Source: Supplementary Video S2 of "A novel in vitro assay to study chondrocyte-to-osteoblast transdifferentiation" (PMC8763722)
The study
The authors grow the mouse chondrogenic cell line ATDC5 in chondrogenic medium (insulin, ascorbate 2-phosphate, 6% oxygen) for 7 days, then change to osteogenic medium (β-glycerol phosphate, ascorbate 2-phosphate, BMP-2, physiological oxygen), and test whether the cells move towards the osteoblast lineage.

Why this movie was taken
It is one of a pair of live-cell recordings from day 7 to day 8, one of control cells kept in chondrogenic medium and one of cells moved to osteogenic medium. From the order in the text, S2 is probably the osteogenic-medium culture, but the file is not labelled, so this is unsure. The frames are greyscale transmitted-light images of a single field, with no fluorescent marker described. Cells were imaged at 37 °C with 5% CO2, one image every 15 min for 24 h (97 frames). A scale bar in µm is overlaid, but its label is cut off at the right edge; no clock is printed.

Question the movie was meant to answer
What do the shape and appearance of the cells do over the day following day 7, and how does this compare with the other medium?

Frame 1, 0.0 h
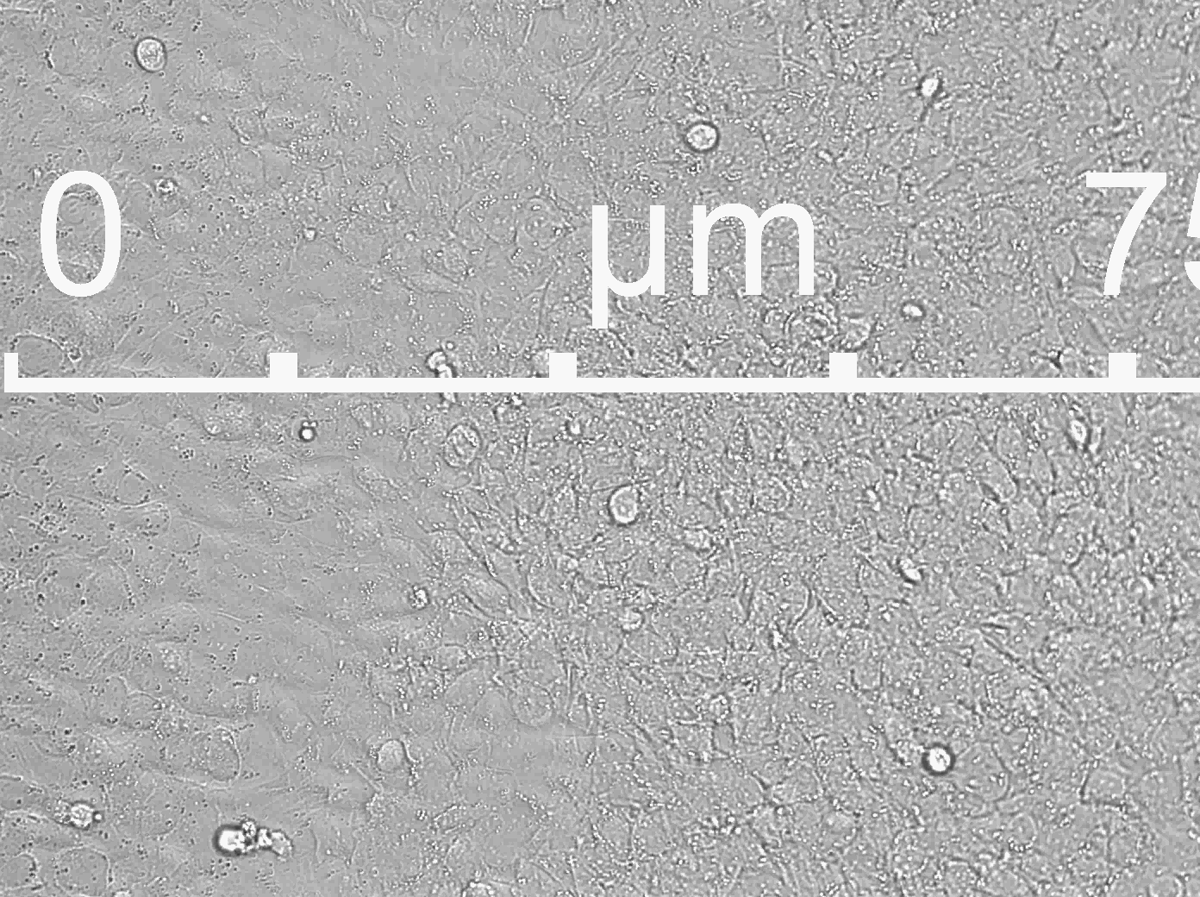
ATDC5 cells are committed chondrocyte precursors that, in insulin and ascorbate, normally pack together, assemble a collagen- and proteoglycan-rich matrix and mature towards hypertrophy; low oxygen favours the cartilage programme through HIF signalling. Moving them to osteogenic medium should reverse several cues at once: BMP-2 drives SMAD signalling and Runx2, higher oxygen relaxes HIF, ascorbate still supports collagen folding, and β-glycerol phosphate supplies phosphate for mineral. The experiment asks whether differentiated cells change identity, rather than dying and being replaced, although this file may instead be the chondrogenic control.

At day 7 the culture is a confluent sheet of flattened, polygonal to spindle-shaped cells whose borders meet or overlap, leaving no clear bare substrate. The cells carry many fine granules, probably vesicles, lipid droplets or secretory organelles; these look different across the sheet, but a focus gradient could explain that, so I would not infer two cell populations. A few rounded, refractile cells sit on or within the layer, and could be in mitosis or detaching; the irregular clusters near the lower edge look more like dying cells or debris. No mineral or cartilage nodule is evident, and shape alone cannot establish lineage.

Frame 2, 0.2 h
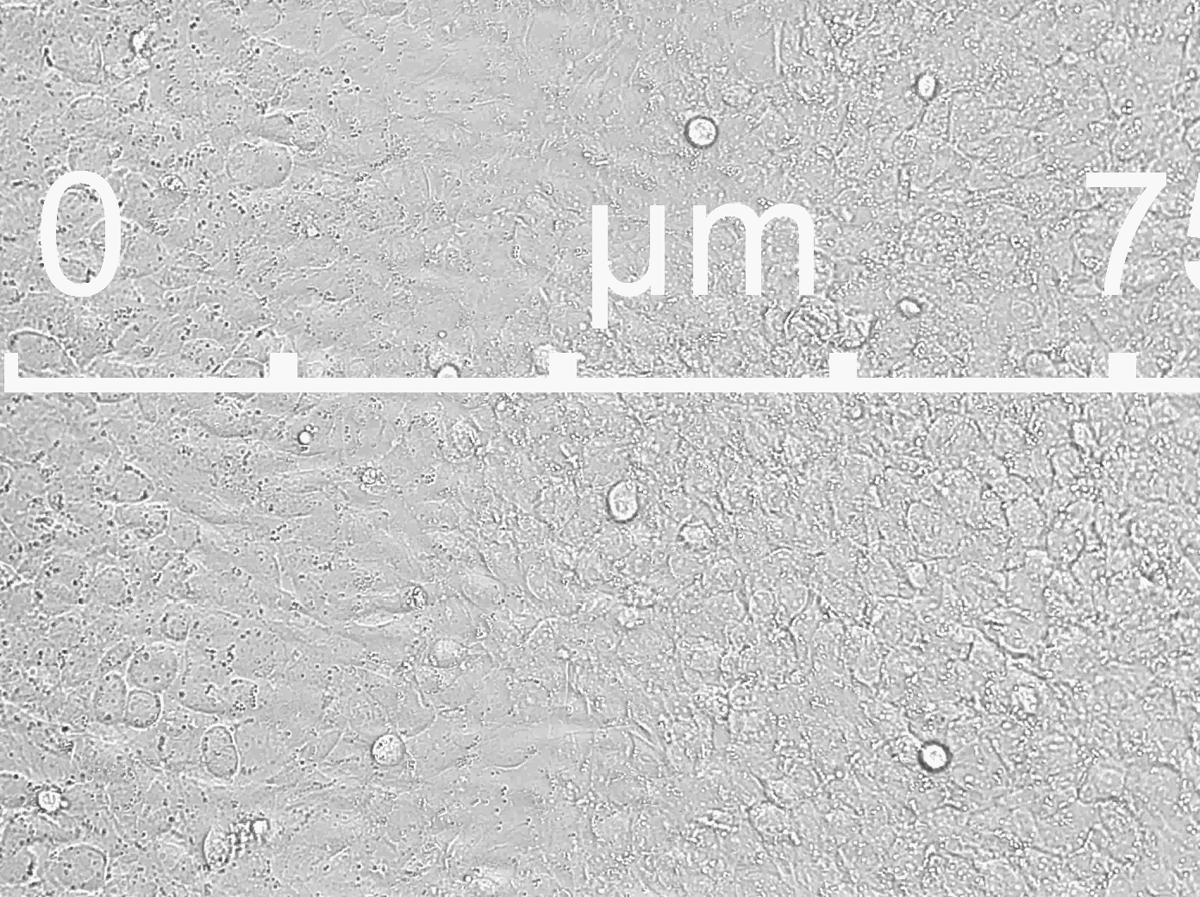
The sheet stays confluent over this first quarter hour, with no visible change in cell arrangement. That is expected: BMP-2 can activate SMADs within minutes, but remodelling the cytoskeleton and matrix through new transcription takes hours, so an unchanged layer does not tell us which medium this is.

Several rounded cells keep their positions and refractility, so they are at least loosely held by the layer. Fifteen minutes is too short to separate mitotic rounding from dying cells, since mitosis commonly lasts longer than that. The rounded cell near the upper left corner has given way to a smaller bright body with a fainter granular body beside it; it may have divided into two unequal-looking daughters, or be dying and breaking up. The lower-left cluster has rearranged and is less refractile, which fits loosely attached dying cells or debris.

Granules now look dark across more of the sheet and rounded cell outlines emerge there, most likely a focus shift, which strengthens the earlier caution against inferring two populations.

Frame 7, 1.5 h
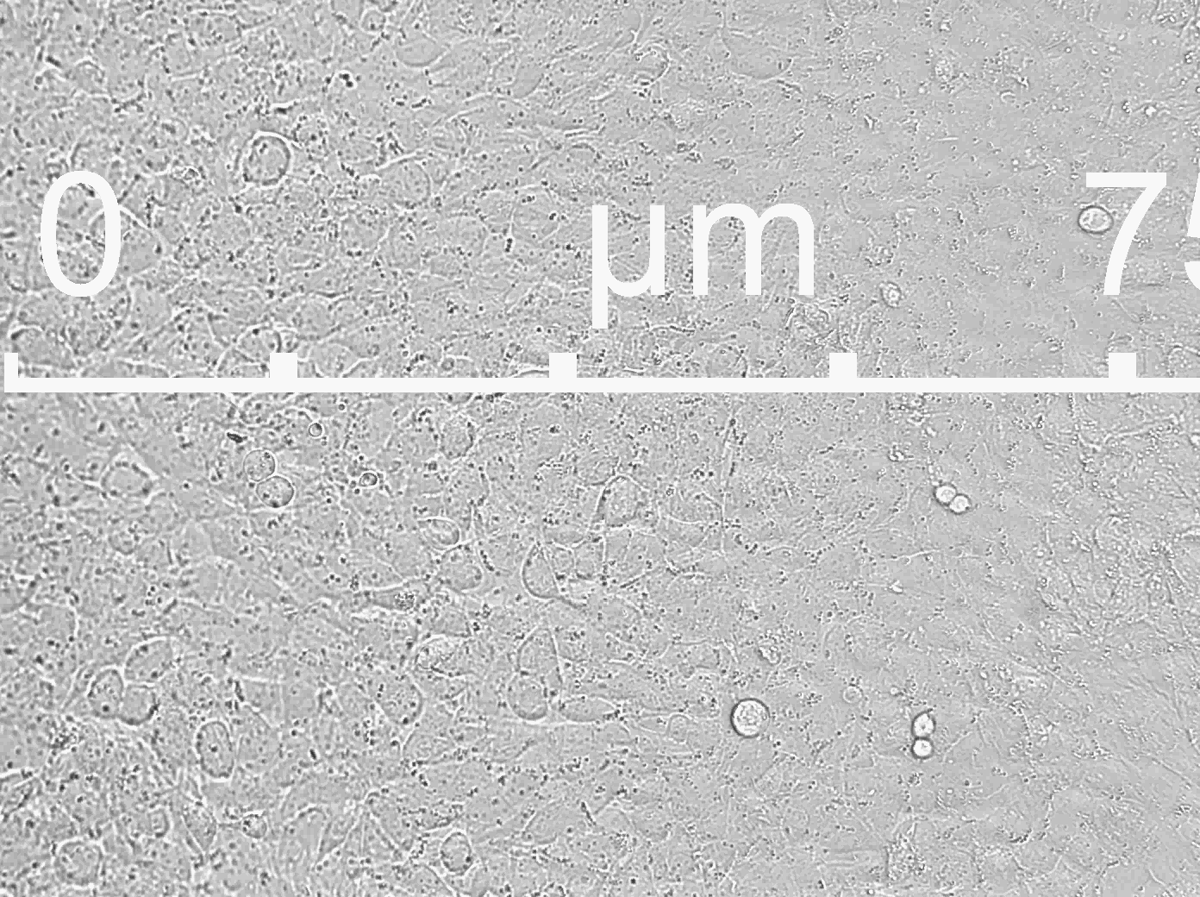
The sheet is still proliferating at day 7. At least four rounded cells divide in this interval, which settles the earlier mitosis-or-dying question for those cells. The upper central one becomes two by 0.5 h, and its daughters lose their refractility and flatten back into the layer over the next hour. A second, in the right half of the layer, is round by 0.8 h and paired by 1.0 h. A third, left of centre, is round at 0.8 h and two-lobed at 1.0 h. The lower right cell stays round for at least an hour, then becomes a pair by 1.5 h. Cortical actomyosin tension and loosened adhesions normally produce such rounding, and daughters respread as they rebuild adhesions.

Two more cells have rounded without dividing yet. The bright lower-left bodies fade and turn granular where they sit over the first hour, so they are more likely dying cells breaking down than cells that floated off, though focus adds to the fading.

So confluence has not arrested these cells and many are not terminally differentiated. Post-confluent division is known in ATDC5 condensation, so this identifies neither the medium nor the lineage. Dark granules and outlines now extend further across the sheet, as a continuing focus shift would produce.

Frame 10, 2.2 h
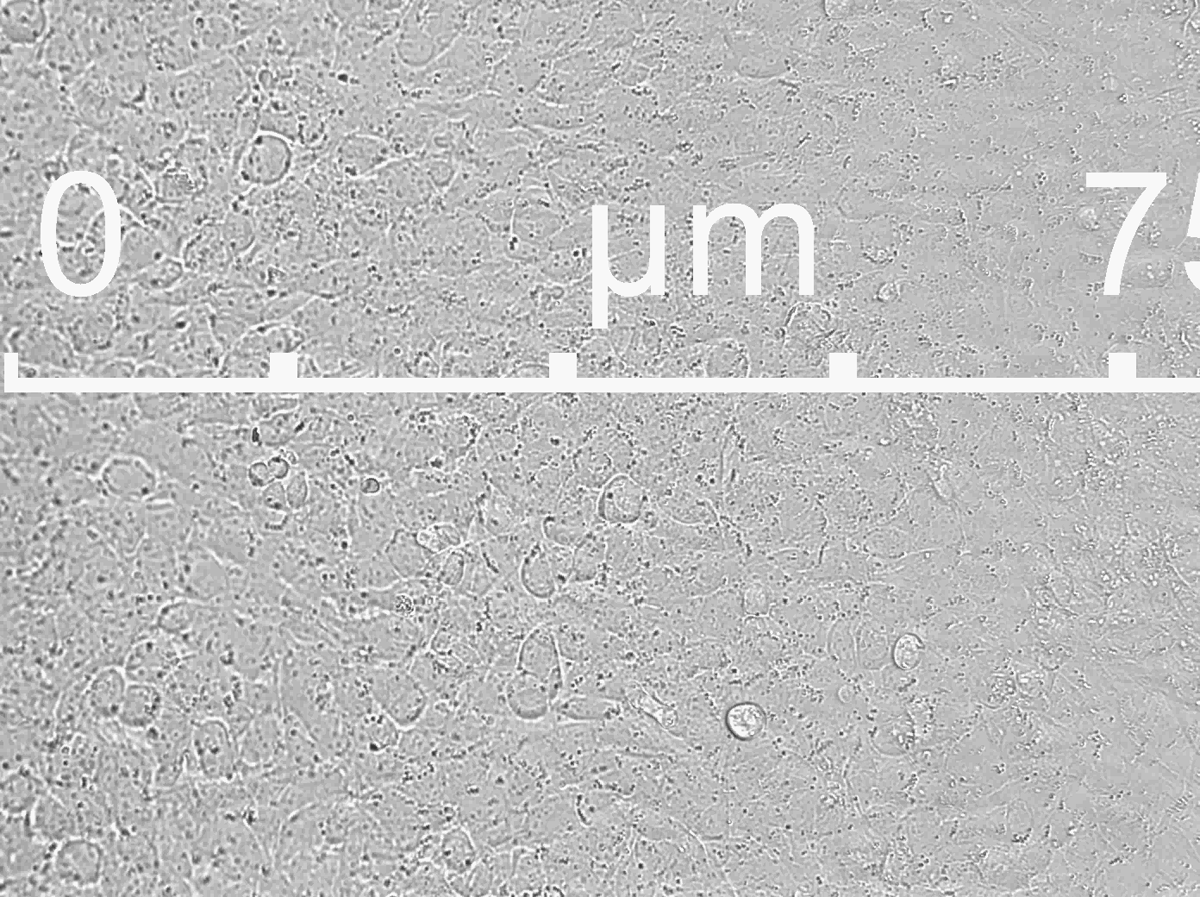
The sheet keeps proliferating, now with a local burst. Two touching round cells left of centre, just below the scale bar, divide within about 15 to 30 minutes of each other: the lower is a pair by 1.8 h, the upper by 2.0 h, leaving a four-cell cluster. They may be sisters from an earlier division that stayed in step, but their origin is not shown. Nearby, a smaller oval cell becomes two-lobed by 2.0 h, probably another division.

The two right-hand daughter pairs lose refractility and respread within about 45 minutes, as cortical tension falls and adhesions re-form. The upper-right rounded cell turns irregular at 1.8 h, then flattens, probably after dividing, although the overlay hides part of it. The central round cell remains undivided, and another rounds above the respreading lower-right pair.

Several large oval outlines persist without dividing, so they are more likely interphase cells than mitotic ones. None of this yet shows lineage change.

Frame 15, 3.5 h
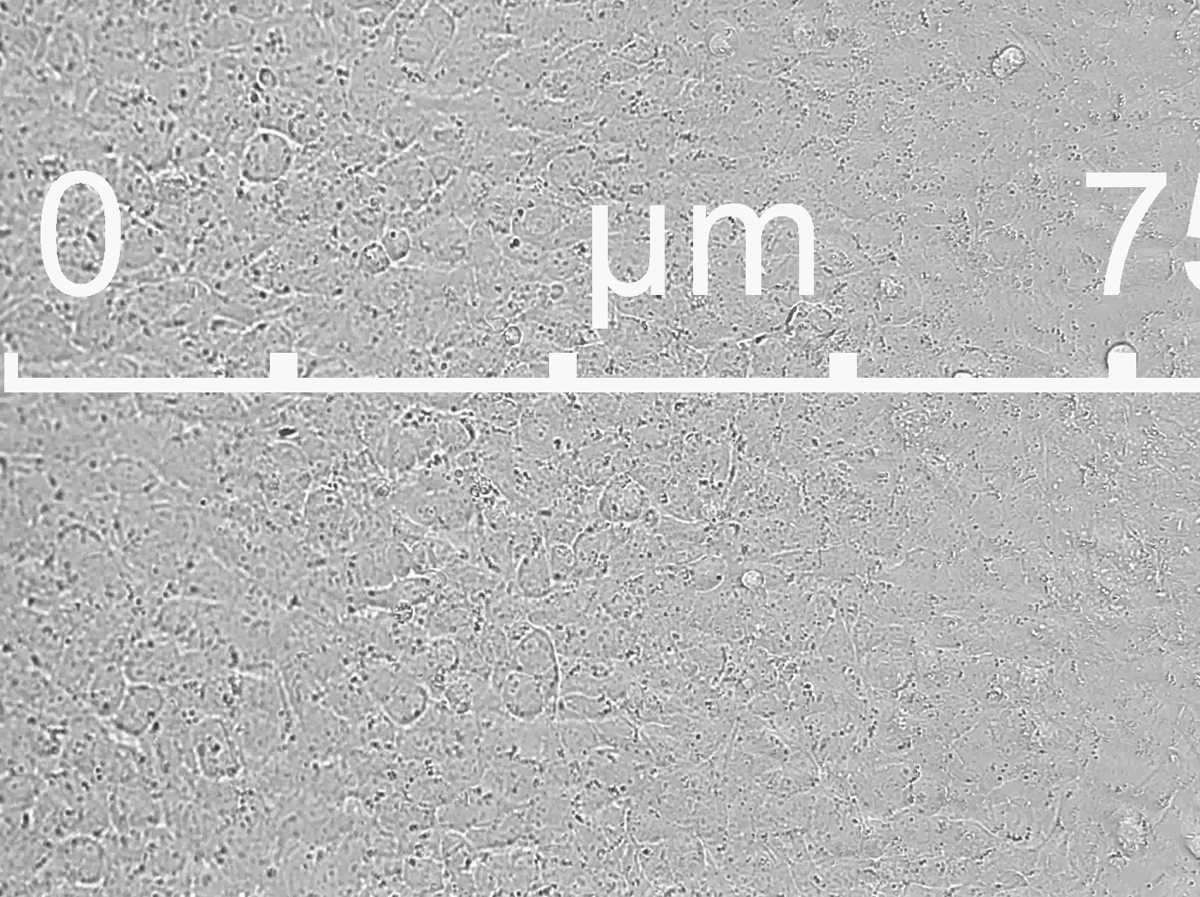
The sheet is still dividing, and the cells rounded at 2.2 h now finish mitosis. The central one breaks into three bright lobes by 2.5 h, shows two bodies by 2.8 h and is flattening by 3.0 h. The third lobe was probably a bleb, where cortical tension pushes cytoplasm out during cytokinesis, since a three-way split should have left three daughters. The oval cell to its upper right pairs by 2.8 h and largely respreads by 3.2 h.

Another cell above the central one pairs by 2.8 h, but a small refractile body remains at 3.5 h, perhaps a slow-spreading daughter or a shed fragment. A cell left of centre, above the scale bar, is round at 3.0 h and appears paired by 3.5 h. The earlier four-cell cluster has merged back into the layer.

New rounded cells appear toward the right, so divisions are staggered. The daughters' return to a confluent sheet suggests continued crowding, without identifying lineage or medium.

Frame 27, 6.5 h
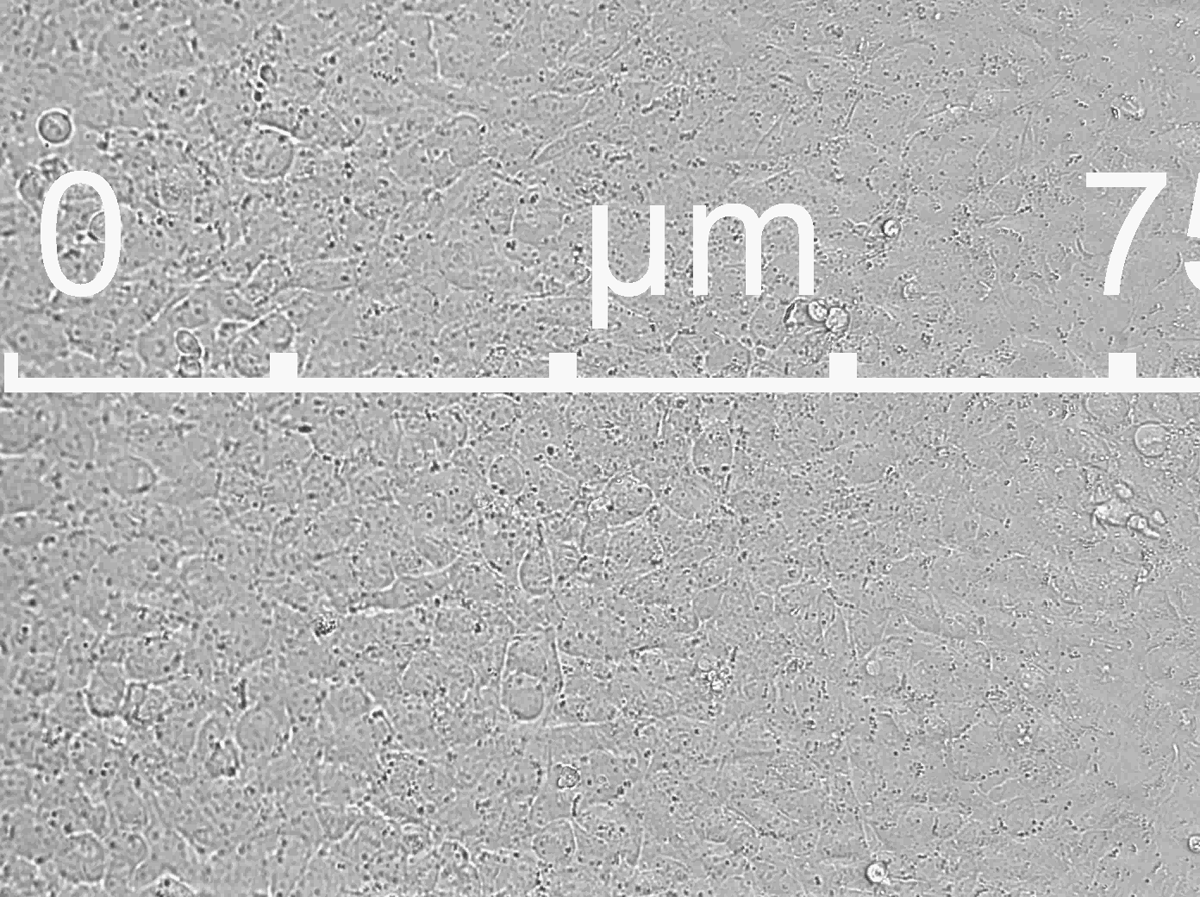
The sheet keeps dividing, with a complete rounding, splitting and respreading taking roughly an hour or so, so most cytoskeletal change here is still mitotic rather than a shift in resting cell shape. A cell just below the scale bar, right of centre, is round at 4.5 h, paired by 4.8 h and flat by 5.5 h. One near the bar's zero end is round at 5.0 h, paired by 5.2 h and has respread by 6.5 h, when a new pair appears beside it. A cell at upper left is round at 5.2 h and a pair by 5.5 h, and other pairs form toward the lower right.

A first clear candidate for death appears in the sheet. Right of the unit label, a cell is granular and irregular from 4.5 h, draws into a ball at 5.2 h and has shrunk to a small refractile body by 6.0 h with no daughters, as apoptosis could produce. Two touching round bodies nearby persist from 5.8 to 6.5 h without flattening; they could be slow daughters or dying cells. A cell near the right edge lengthens into a dumbbell at 6.2 h, which looks like cytokinesis, but is a lobed cluster at 6.5 h, so its daughters are either blebbing or failing.

The large oval cells remain, supporting interphase. No nodule or collective elongation marks a lineage change.

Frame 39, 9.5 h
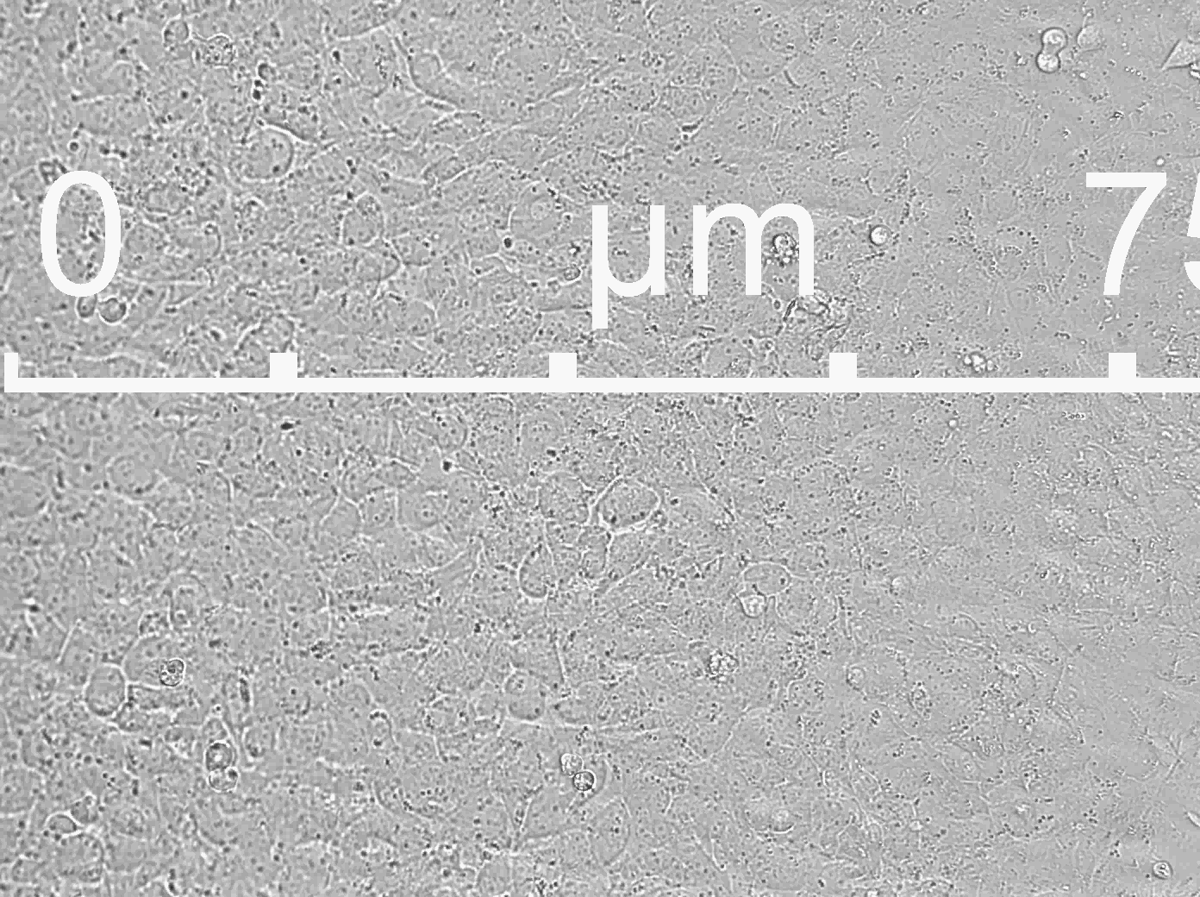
Cell loss now becomes a clear part of the sheet's turnover: at least four cells bleb without yielding daughters while others divide. Well below the scale bar, one cell toward the left turns into a blebbed, granular cluster by 7.5 h and is a small compact body by 9.0 h. Near the midline another blebs at about 7.0 h and is compact by 8.0 h, and a third, right of centre, is granular from 6.5 h and never respreads. A fourth, among the unit-label letters, becomes a blebbed, refractile cluster at 8.8 h. Apoptosis fits these best: caspases activate actomyosin, the cortex blebs, and the cell shrinks. The two round bodies beside the unit label turn irregular rather than cleanly respreading, which favours death; the cell next to them rounds at 7.2 h, pairs at 7.5 h and is flattening by 8.0 h, so it is a separate, normal division.

Division remains quick. The round upper-left cell is a pair by 6.8 h and nearly flat by 7.5 h. Below the bar's zero end, an oval cell at 8.0 h pairs by 8.5 h and is largely flat by 9.0 h. A rounded lower-left cell is two-lobed by 9.2 h, and pairs form under the zero and at upper right by 9.5 h.

Polygonal borders look clearer on the left, perhaps from crowding, but focus could contribute. Turnover may stem from crowding or the medium change; neither establishes lineage.

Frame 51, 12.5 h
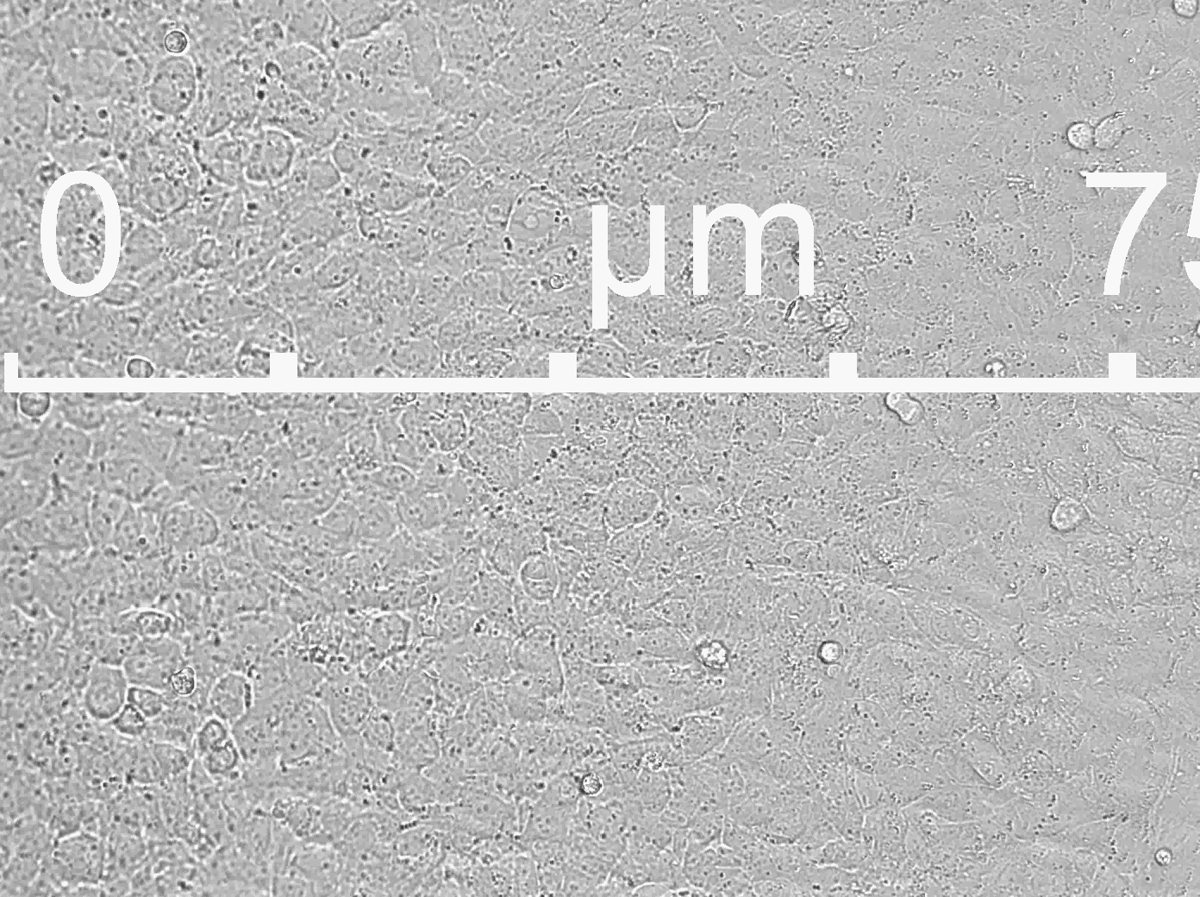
Apoptosis is plainest here right of centre, where two neighbouring cells die within half an hour of each other. The lower one is a mass of blebs at 9.8 h and the upper at 10.2 h, and both have drawn down to refractile bodies by 10.8 h without daughters. The lower body stays bright to 12.5 h, while the upper turns pale at 12.2 h and has almost faded by 12.5 h, as a corpse does when its membrane fails. At upper left, a granular cell also compacts by 10.2 h and persists. The two deaths may share a local cause, or coincide.

The sheet is still cycling around them. Left of centre, below the bar, a cell is round at 11.0 h, a clear pair by 11.8 h and almost flat by 12.5 h, so mitosis and respreading are as quick as earlier. The pairs at upper right and under the zero also respread. A neighbour rounds at 11.5 h but breaks into two small bodies at 11.8 h and is an irregular, granular patch by 12.5 h, more like blebbing than daughters spreading. New round cells beneath the zero and a pair at upper right at 12.2 h show further divisions.

Older granular bodies last the full three hours without spreading. With no professional phagocytes expected in this monoculture, neighbours probably clear corpses slowly.

The resting cells show no collective shape change, nodule or evident mineral.

